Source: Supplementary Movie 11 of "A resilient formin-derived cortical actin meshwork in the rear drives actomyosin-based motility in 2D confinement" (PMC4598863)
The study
The authors study how the actin cortex of Dictyostelium discoideum amoebae is built and what it does in cell migration, with and without confinement. They focus on formin A (ForA), an actin-assembly protein, and use gene disruption mutants.

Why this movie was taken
To examine cells lacking myosin II, with and without ForA, under confinement. Left panel, labelled mhcA-: cells without myosin II heavy chain. Right panel, labelled mhcA-/forA-: the same background with the forA gene also disrupted. Growth-phase cells in PB buffer lie between glass and a thin (0.17 mm) sheet of 2% agar that compresses them; they were left to adapt for 90 min before imaging. Phase contrast, 10x magnification; no fluorescent marker. The printed clock (min:s) runs from 00:00 to 30:00 over 121 frames, so about 15 s apart if evenly spaced. Scale bar 25 µm according to the movie caption.

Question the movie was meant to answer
How do the position, shape and outline of compressed cells behave over time, and does this differ between the two genotypes?

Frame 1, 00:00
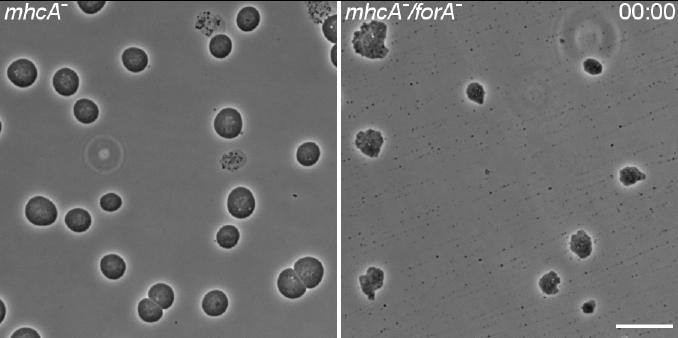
Dictyostelium amoebae hold their shape with a thin actin cortex under the plasma membrane. Arp2/3 builds its branched networks, formins such as ForA add long unbranched filaments, and myosin II crosslinks and contracts the mesh. In other work, compression recruits myosin II to the cortex and makes cells bleb (PMC7007555), and ForA collects at the rear of migrating cells with other formins (PMC11524191). Both strains here lack myosin II, so the movie asks what ForA contributes to a cortex that cannot use this motor when agar squeezes the cell.

After 90 min of adaptation the genotypes already differ. The mhcA- cells are nearly circular and smooth-edged, about 9-14 µm across, with no obvious pseudopod or tail. Uncompressed mhcA- cells in a companion movie are irregular and crawl, so this roundness goes with the compression, which their cortex appears to bear evenly. Two pairs touch along flattened contacts; they could be neighbours or daughters from a recent division. A few pale, granular bodies are probably lysed cells.

Most mhcA-/forA- cells have ragged, lobed outlines, some with a tapered projection, and they vary widely in size; one small oval cell is smooth. That suggests a cortex that yields unevenly, but the lobes could be blebs or actin-driven protrusions. One frame cannot show whether either strain moves, and compression may differ between the panels.

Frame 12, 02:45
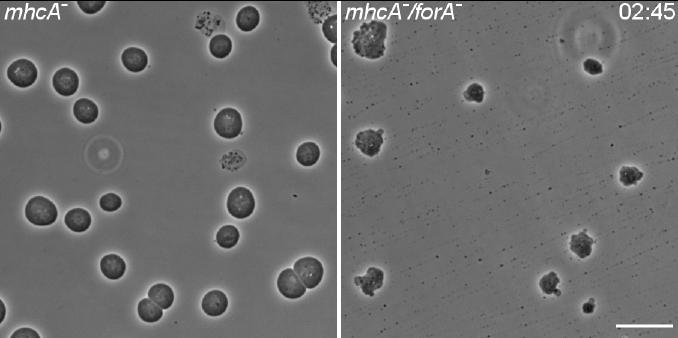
The two cortices now differ in how they behave over time. Without myosin II, the mhcA- cells stay where they are and keep smooth, round outlines, and the flattened contacts of the paired cells persist. Only bright granules shift inside some of them, so these cells are alive inside a quiet cortex. The granular bodies stay unchanged, which fits lysed cells.

The mhcA-/forA- cells also stay in place, but they keep remodelling their edges. The lower-left cell shortens its projection while pushing a lobe out on another side. The cell above it grows a small lobe that lasts more than a minute, and the cell with the tapered end draws it back to a blunter shape.

Losing ForA probably leaves weak patches where pressure or actin assembly can push the edge out. Retraction here cannot use myosin II, so actin turnover, crosslinking and membrane tension are likely candidates. Lobes on changing sides would largely cancel out, which may be why these cells have not yet travelled.

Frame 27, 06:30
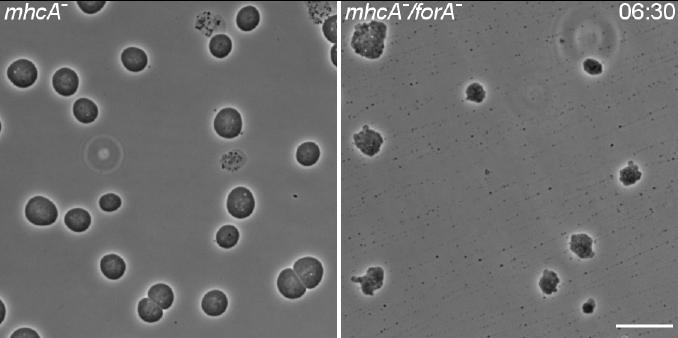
The mhcA-/forA- cells keep replacing one protrusion with another, so their cortex gives way in different places while the cell bodies stay put. Some yielding sites also travel along the edge. The small cell lateral to the largest one carries a broad lobe along its side and rounds it into a knob by 04:15. The large cell near the pointed one loses a small lobe by about 03:00, bulges on the neighbouring flank, and by 06:00 bulges again further round in the same direction. The cell nearest the smallest one extends its knobbed lobe until about 03:45, draws it in within a minute and a half, then swells on the other side. The pointed cell blunts its tip and raises a lobe roughly at right angles to it. The lower-left cell lengthens an arm over a few minutes, yet its body does not follow.

Several new lobes are paler than the body, as expected of thin or organelle-poor cytoplasm in a bleb. However, they often take a minute or more to reach full height, whereas Dictyostelium blebs normally expand abruptly and need myosin II even under load (PMC7007555). The agar may supply the pressure here, or actin assembly may push the edge; phase contrast cannot decide.

The mhcA- cells remain round and stationary, so loss of myosin II alone does not destabilise the outline here.

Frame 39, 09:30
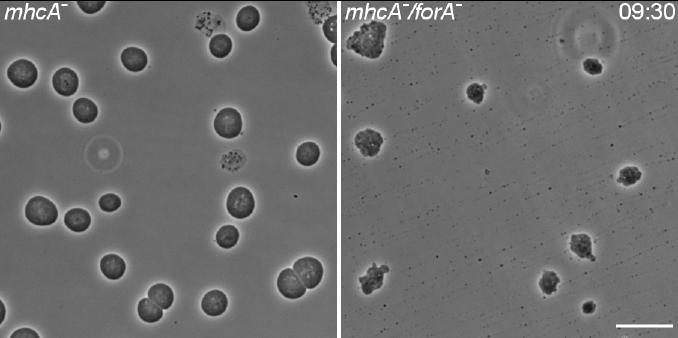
The mhcA-/forA- cells keep reversing their protrusions instead of building on them, so vigorous edge activity still produces almost no travel. The lower-left cell shows this best: the arm it had lengthened for minutes is mostly drawn in within about a minute, and a knobbed arm then grows from the opposite side. Such quick withdrawal shows that retraction does not need myosin II. Membrane tension and loss of actin support are plausible causes, and displaced cytoplasm could help fill the new arm.

Other cells are out of step. The large cell near the pointed one develops its bulge into a projection with a knob at the tip, and the largest cell spreads one corner outward. The cell between the largest and lower-left cells draws in its lobe and becomes nearly round, so the cortex without ForA can still even out, at least temporarily.

The mhcA- cells keep their outlines and positions, with only granules shifting inside some.

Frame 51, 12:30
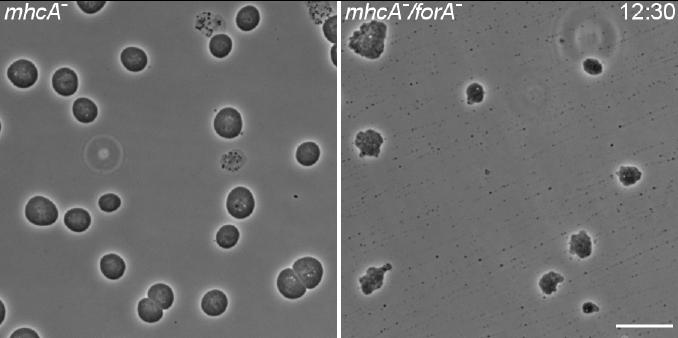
The mhcA-/forA- cells keep making and withdrawing protrusions locally, so without ForA their cortex never settles into one stable front. The large cell near the pointed one pulls in its knobbed projection within about a minute and a half. Smaller bumps then appear elsewhere on its edge, mainly on the opposite side, while its body stays put. That is another fairly quick retraction without myosin II, consistent with membrane tension and actin turnover.

Lifetimes differ between cells. The lower-left cell keeps its arm, which becomes a narrow neck with a rounded knob. Pressure may have filled the knob and new cortex stabilised the neck, but phase contrast cannot show this. The smallest cell, which carried a pale lobe for the first eight minutes or so and then drew it in, pushes out another from 10:15 on a different side. The cell between the largest and lower-left ones, nearly round at about 09:00, becomes lobed again, so its smoothing was temporary.

The mhcA- cells again hold their outlines and positions, and the paired contacts persist.

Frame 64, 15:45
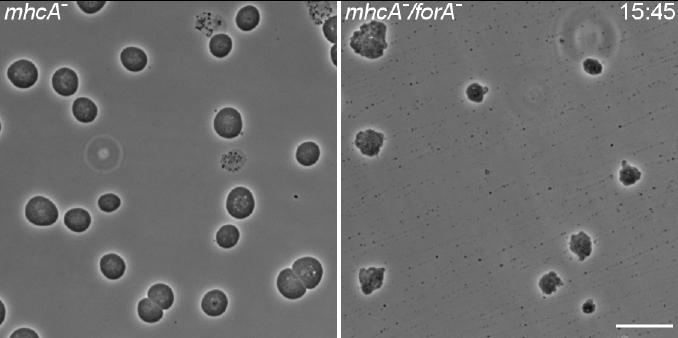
The mhcA-/forA- cells keep taking back protrusions and starting others, so their cortex still fails to commit to one front. The lower-left cell loses its knobbed arm over about two minutes: the knob shrinks first, the arm tapers, and then only a blunt corner remains while the body fills out. Cytoplasm probably drains back as the arm's actin support is lost and membrane tension pulls it in. The neck was therefore only temporarily stable, which weakens the earlier idea that new cortex had stabilised it.

Others follow their own timing. The large cell near the pointed one extends and withdraws a lobe over about three minutes, then points outward on the opposite side. On the pointed cell a bulge shifts along the edge and slowly rises into a knobbed lobe. The smallest cell retracts one lobe by 14:00 and raises another on a neighbouring side by 15:30. The cell between the largest and lower-left ones smooths again, so its outline swings between lobed and rounder states.

The mhcA- cells remain round and stationary, so ForA still appears to keep the outline even without myosin II.

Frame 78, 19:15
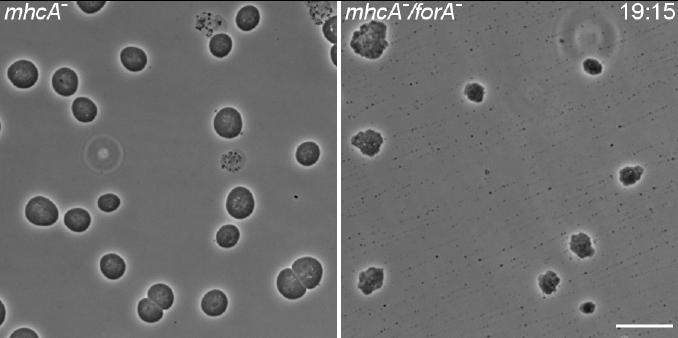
The mhcA-/forA- cells still shift the yielding site around their edges, and one now swaps sides clearly. The cell between the largest and lower-left ones, rounded at 15:45, pushes a lobe from one flank by about 17:30. As that lobe withdraws after 18:00, a pointed projection grows from the opposite flank. Cytoplasm may be moving from one weak site to another, but this timing would also fit independent actin assembly and disassembly. The body barely shifts.

Other cells retract without myosin II. The pointed cell absorbs its knobbed lobe by about 18:00, then broadens on a neighbouring side. The small cell lateral to the largest one loses its knob by 17:30 and stays compact, with only slight corners. The largest briefly rounds up a bud on its edge.

Not every cell lacking ForA is lobed: one small oval cell keeps a compact outline, so the defect's visible strength varies, perhaps with cell size or local compression. The mhcA- cells remain round and stationary.

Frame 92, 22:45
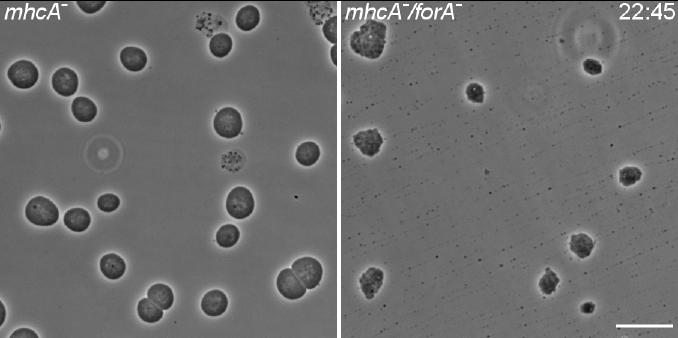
The mhcA-/forA- cells can pull their edges back to a compact outline without myosin II, but this smoothing is cell-autonomous and probably temporary. The cell between the largest and lower-left ones keeps its pointed projection until about 21:00, when the tip narrows to a knob, then draws it in by 22:15. The pointed cell absorbs its tip quickly, between 21:00 and 21:30. The large cell near it pushes out a knob around 20:30 and has withdrawn it by 22:45.

Meanwhile, the lower-left cell tapers at its lower end, and the cell nearest the smallest one elongates and grows a narrow knob. Opposite changes at the same time argue against a panel-wide shift in compression and favour local actin turnover and membrane tension.

The mhcA- cells stay round and in place. Their internal spots appear and vanish as well as shift, so my earlier "granules" may include vacuoles, possibly contractile vacuoles expelling water.

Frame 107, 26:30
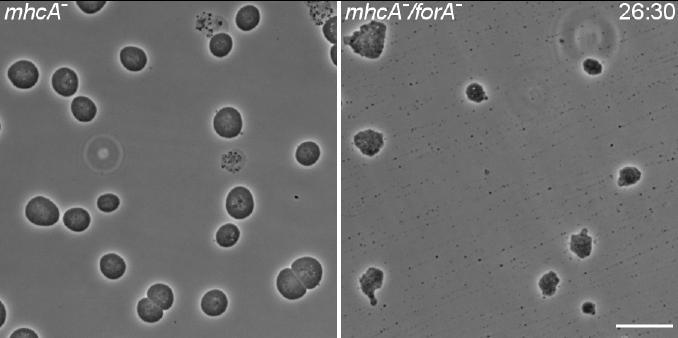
The mhcA-/forA- cells again move a yielding site along the edge, and one does so in clear steps. The large cell near the pointed one, compact at 22:45, raises a lobe at one corner by 24:30. By 25:15 a second bump stands beside it, and by 26:30 the first has sunk back while the second has become a necked knob. The pointed cell's new lobes also shift to a neighbouring part of its edge. One bleb could be tearing the membrane from the cortex sideways, or an adjacent patch could give way as the first heals; 15 s sampling in phase contrast cannot decide.

The lower-left cell draws its tapered end into a narrow arm with a knob over about three minutes, but its body does not follow. The cell nearest the smallest one has meanwhile withdrawn its knob by about 24:00, again without myosin II.

The mhcA- cells remain round and stationary, so the contrast in edge stability still follows ForA.

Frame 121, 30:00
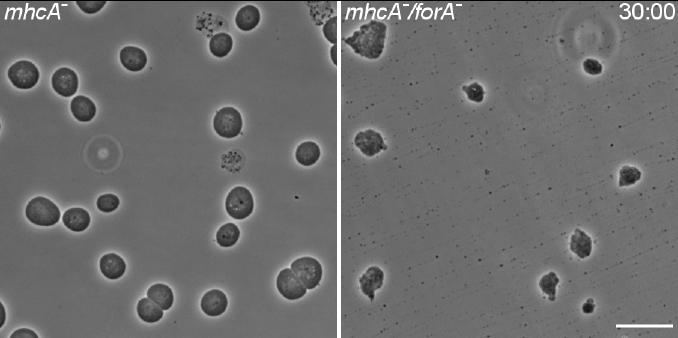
The mhcA-/forA- cells end the half hour as they began it, replacing protrusions without moving their bodies. The small cell lateral to the largest one withdraws its knob by 27:45, stays compact for about a minute, then by 29:30 pushes a pointed projection from the opposite side. That pause argues against direct transfer of cytoplasm between the two sites, and suggests that the cortex heals at one and later fails, or assembles actin, at another.

The cell between the largest and lower-left ones raises a bump that shifts along its flank and narrows into a knob by 30:00, another case of a yielding site moving along the edge. The large cell near the pointed one absorbs its necked knob by 29:30, and the lower-left cell's arm thins and shortens, while the cell nearest the smallest one grows a new arm. All the withdrawals occur without myosin II.

The mhcA- cells stay round throughout and shift by less than 2 µm in half an hour, so ForA probably stabilises the compressed cortex by a route that does not require myosin II. How it does so cannot be seen without labelled actin.

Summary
Compressed Dictyostelium cells hold their outline by balancing internal pressure and actin protrusion against the cortex and membrane. The mhcA- cells keep this balance without myosin II. They are round and smooth from 00:00 to 30:00, and touching pairs stay together. Internal spots that move, appear and vanish suggest living cells under a quiet cortex.

In all but one of the mhcA-/forA- cells the edge yields at changing sites. The lower-left cell extended an arm by 06:30, withdrew it, made a knobbed arm on the far side by 12:30, lost that by 15:45, and ended with a narrow tail. Other cells alternated between lobed and compact outlines out of step with one another, and some yielding sites travelled along the edge from the first minutes (06:30, 15:45, 26:30, 30:00). Lobes typically lasted three to four minutes, and many retracted within one or two, without myosin II. They largely cancelled out, so bodies hardly travelled. ForA probably strengthens or repairs the cortex, but phase contrast cannot show that, nor firmly separate blebs from actin-driven protrusions.

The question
The movie answers clearly that the genotypes differ in shape and outline. The mhcA- cells remain round and smooth, whereas most mhcA-/forA- cells are irregular and keep remodelling; 00:00, 06:30, 15:45, 22:45 and 30:00 all show this. Position differs little: measured cells of both genotypes end less than 2 µm from where they began, and free debris in the mhcA- field shifts by up to about 1 µm, so little of this need be active movement.

Companion movies give context. Uncompressed cells of both genotypes are irregular and crawl, so the contrast in outline appears under compression. Wild-type cells and some forA- cells travel under agar, so the immobility here goes with loss of myosin II.

It answers only partly what ForA does. The stable outline does not require myosin II and depends on ForA in this background. However, fields are single, mutant cells are few, compression is unmeasured, and there is no rescue.

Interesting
1. The mhcA-/forA- cells raise pale, rounded lobes without myosin II, although in other work load-induced Dictyostelium blebs need this motor and expand abruptly (PMC7007555). Many lobes here take a minute or more to grow. The agar load may supply the pressure behind a weak cortex, or actin may push; actin turnover, membrane tension or other myosins could drive retraction. The cycle is certain, its cause is not. Faster imaging with actin and membrane markers, plus sorbitol to lower internal pressure and actin inhibitors, would test it.

2. One small oval mhcA-/forA- cell stays almost compact, with only bumps below 1 µm around 08:30, while cells both slightly larger and smaller form lobes. Size alone therefore seems insufficient; local compression, low internal pressure or poor viability might explain it. Confidence is low. Nuclear and viability stains, with graded agar load, would help. Nuclear staining would also test whether the wide size range reflects faulty cytokinesis, known for myosin II mutants in suspension.

3. Close mhcA- neighbours draw together: in six separate pairs that began about 3.5-7 µm apart, the gap narrows by 1-2 µm by 30:00, whereas one pair 26 µm apart barely changes. Settling of the gel or fluid forces between cells could pull them passively, or residual actin-driven spreading could close the gap. The narrowing is clear, its cause is not. Tracking many cells against beads in the agar, with fixed cells as a control, would separate these.

